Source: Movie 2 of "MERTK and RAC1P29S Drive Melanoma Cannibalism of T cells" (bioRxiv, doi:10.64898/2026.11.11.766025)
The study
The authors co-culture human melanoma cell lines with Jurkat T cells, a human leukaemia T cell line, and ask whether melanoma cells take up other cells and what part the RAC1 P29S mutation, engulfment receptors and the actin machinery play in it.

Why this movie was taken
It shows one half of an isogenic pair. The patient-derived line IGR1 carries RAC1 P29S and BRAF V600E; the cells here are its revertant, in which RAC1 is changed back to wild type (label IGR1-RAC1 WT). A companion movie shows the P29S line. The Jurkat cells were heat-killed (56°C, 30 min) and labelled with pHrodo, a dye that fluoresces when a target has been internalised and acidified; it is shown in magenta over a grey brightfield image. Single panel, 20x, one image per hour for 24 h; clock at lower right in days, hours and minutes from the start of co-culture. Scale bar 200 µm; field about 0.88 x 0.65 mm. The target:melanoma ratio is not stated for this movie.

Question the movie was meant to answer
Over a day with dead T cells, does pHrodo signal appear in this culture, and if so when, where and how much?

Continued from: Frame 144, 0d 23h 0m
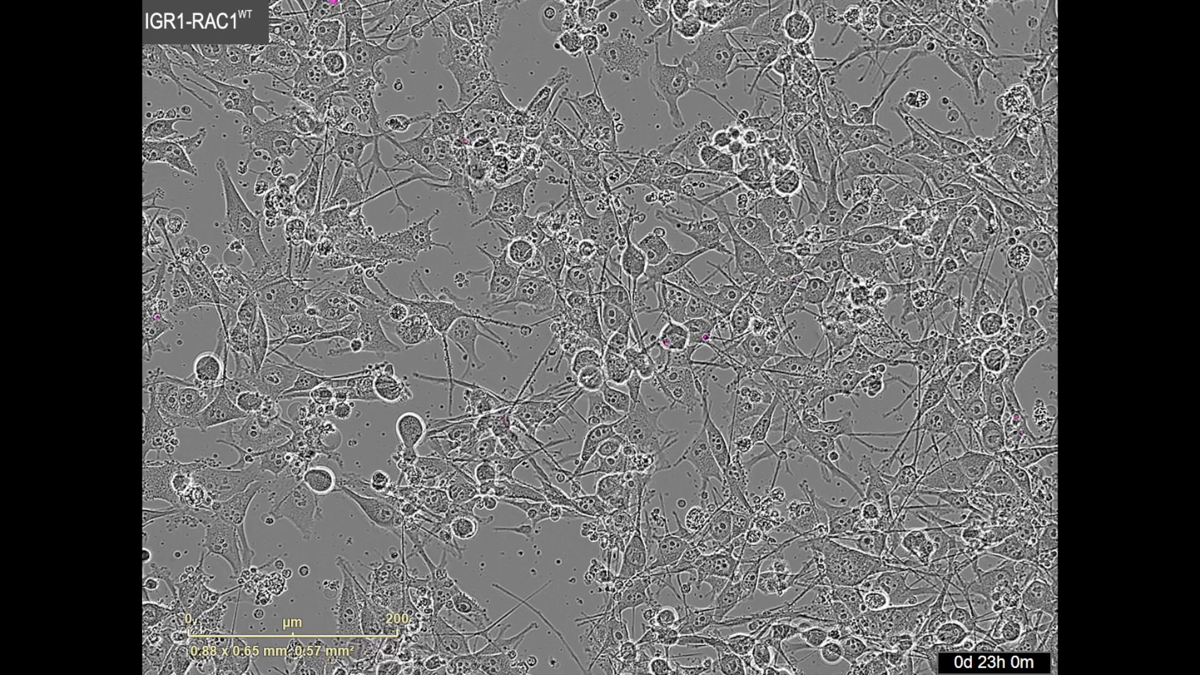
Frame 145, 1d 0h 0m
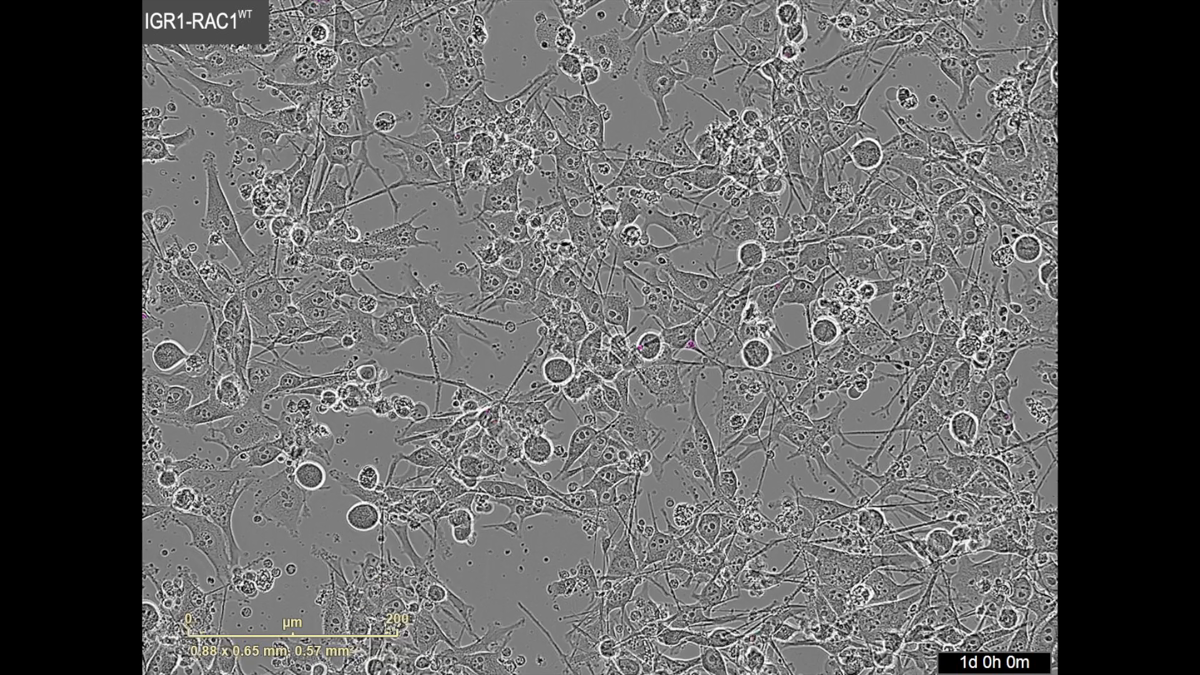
Wild-type RAC1 cells finish the day with about ten detectable pHrodo sites, mostly faint. Two are new candidates seen only in this image: a weak signal on a bright-rimmed round body in the upper layer and another among crowded processes low in the layer. Neither is established as uptake. The long-lived sites, the central pair, the third patch, the crescent and speckled sites and the speck beside the gap, are all still present.

The central pair separates further, from about 38 to 48 µm. The weaker spot keeps its place at the margin of its rounded host as that cell moves relative to its neighbours, whereas the stronger stays in the spread neighbour. A corpse bound outside could also travel with the rounded cell, but the same cell has carried this body since it was spread. It has not divided; a dark central band is probably a metaphase plate.

Beside the large gap, a spread melanoma cell rounds up, probably for mitosis, while the teardrop-shaped cell is gone, having respread or detached. A cluster of smooth lobes in the upper layer becomes granular, probably dying.

Acidified uptake thus stays rare over 24 h, while division and death continue. RAC1's contribution still needs the P29S companion.

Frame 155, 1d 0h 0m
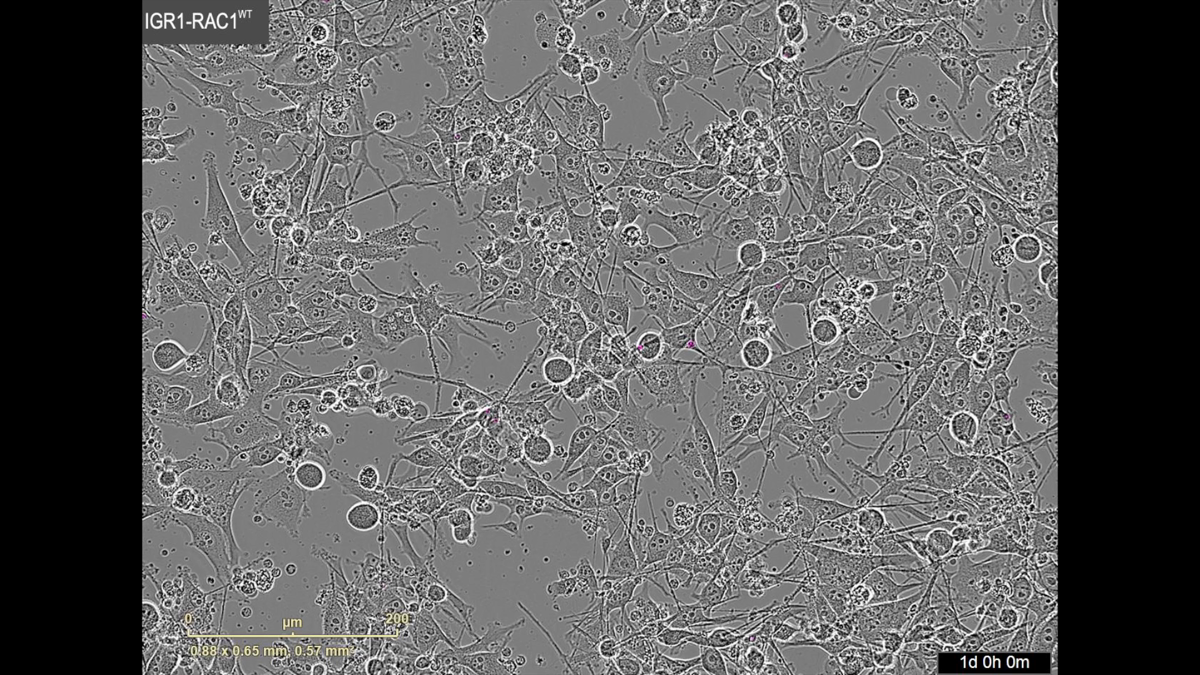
The culture shows no new behaviour: the clock still reads 24 h and every melanoma cell, corpse and bleb cluster keeps its place and shape, so this is the same final image held on screen. The faint pHrodo specks look slightly firmer, but that is display variation rather than further acidification. The rounded host of the weaker central spot therefore cannot yet show whether it divides.

The final sites are mostly old ones. The small speck about 105 µm from the stronger spot of the pair is the one followed beside the gap since 18 h. Two others, each roughly 300 µm away in different parts of the layer, one over a crowded cell group and one next to a large round cell, are the speckled and crescent sites, both detectable at every hour since they appeared at 16 and 15 h. Cargo is therefore retained for many hours with little visible clearance, and the slow rise in sites reflects keeping old cargo as much as new uptake. With wild-type RAC1 the total is still only about ten.

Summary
IGR1 melanoma cells with RAC1 restored to wild type were offered heat-killed Jurkat cells. The corpses cannot crawl or invade, so uptake depends on melanoma membrane and actin; pHrodo reports only cargo that reaches an acidic compartment. No signal was visible at 0 h. Many more corpses settled onto the melanoma cells, mostly within the first hour, yet few became acidified. One weak spot appeared at 3 h, a second in a neighbouring cell at 5 h and a third patch at 9 h. A crescent and a speckled site followed at 15-16 h and a small site at 18 h, and all three stayed to the end. By 22-24 h about eight to ten scattered, mostly weak sites were detectable, some at the field edges. The strongest early spot persisted for about 21 h; the third patch was lost at 14 h and probably returned at 19-20 h. The central pair's spacing varied from about 8 to 48 µm as its two host cells moved, without fusing. Recognisable intact corpses meanwhile fell several-fold by about 15 h. Melanoma cells rounded, some apparently dividing and respreading, while others blebbed into granular debris, probably dying.

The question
Yes, but rarely: pHrodo appears at 3 h, in one spread melanoma cell near the centre, and rises to only about ten small, mostly faint sites over 24 h. The 0, 3, 5, 9, 15-16, 18 and 24 h frames show this course. The movie answers when, where and how much clearly at the level of visible sites. It answers internalisation only partly, because a flat brightfield view cannot separate engulfed cargo from corpses above or below a cell, and some hosts may be dying; small dark bodies staying beside the nucleus of one cell for hours favour internalisation for the central pair. Dark corpses could be unbound, bound or engulfed without acidification. In the companion P29S movie, signal appears at well over a hundred places by 6 h, against two here, and at over two hundred by 24 h. That points to RAC1 status as the main difference, but the P29S field also starts with about twice as many visible corpses, and these are single fields, so replicated, dose-matched counts are needed.

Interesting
1. Acidified cargo lasts. The strongest compartment stays compact for about 21 h at about 5-7 µm, somewhat smaller than a corpse, suggesting slow degradation of a fragment or shrunken corpse. Confidence is moderate for persistence, low for mechanism. Test with LAMP1 and cathepsin reporters, confocal stacks and a pH-insensitive target dye.

2. Cargo may enter mitosis with its host. The weaker central spot stays with one cell from 5 h, through its rounding at 23 h, to a probable metaphase plate at 24 h. In macrophage-like cells, ingested beads are shared between daughters by chance (PMC2535564); the same here would spread cargo and change counts per cell. Confidence is moderate for carriage into mitosis, low for inheritance, since no division was seen. Test with membrane and histone markers and faster imaging.

3. Dead targets disappear without being seen to acidify. Intact corpses become several-fold fewer in this culture, and in the P29S one too, while the image stays sharp, so lysis or detachment may remove targets before uptake. Confidence is moderate for the loss, low for its cause. Test with a no-melanoma control and a pH-insensitive target dye.

4. Melanoma cells appear to die alongside dividing ones, adding unlabelled debris that could compete for uptake. Confidence is moderate for death, low for competition; the cause is unknown. Test with death dyes, a no-Jurkat control and separately labelled melanoma cells.

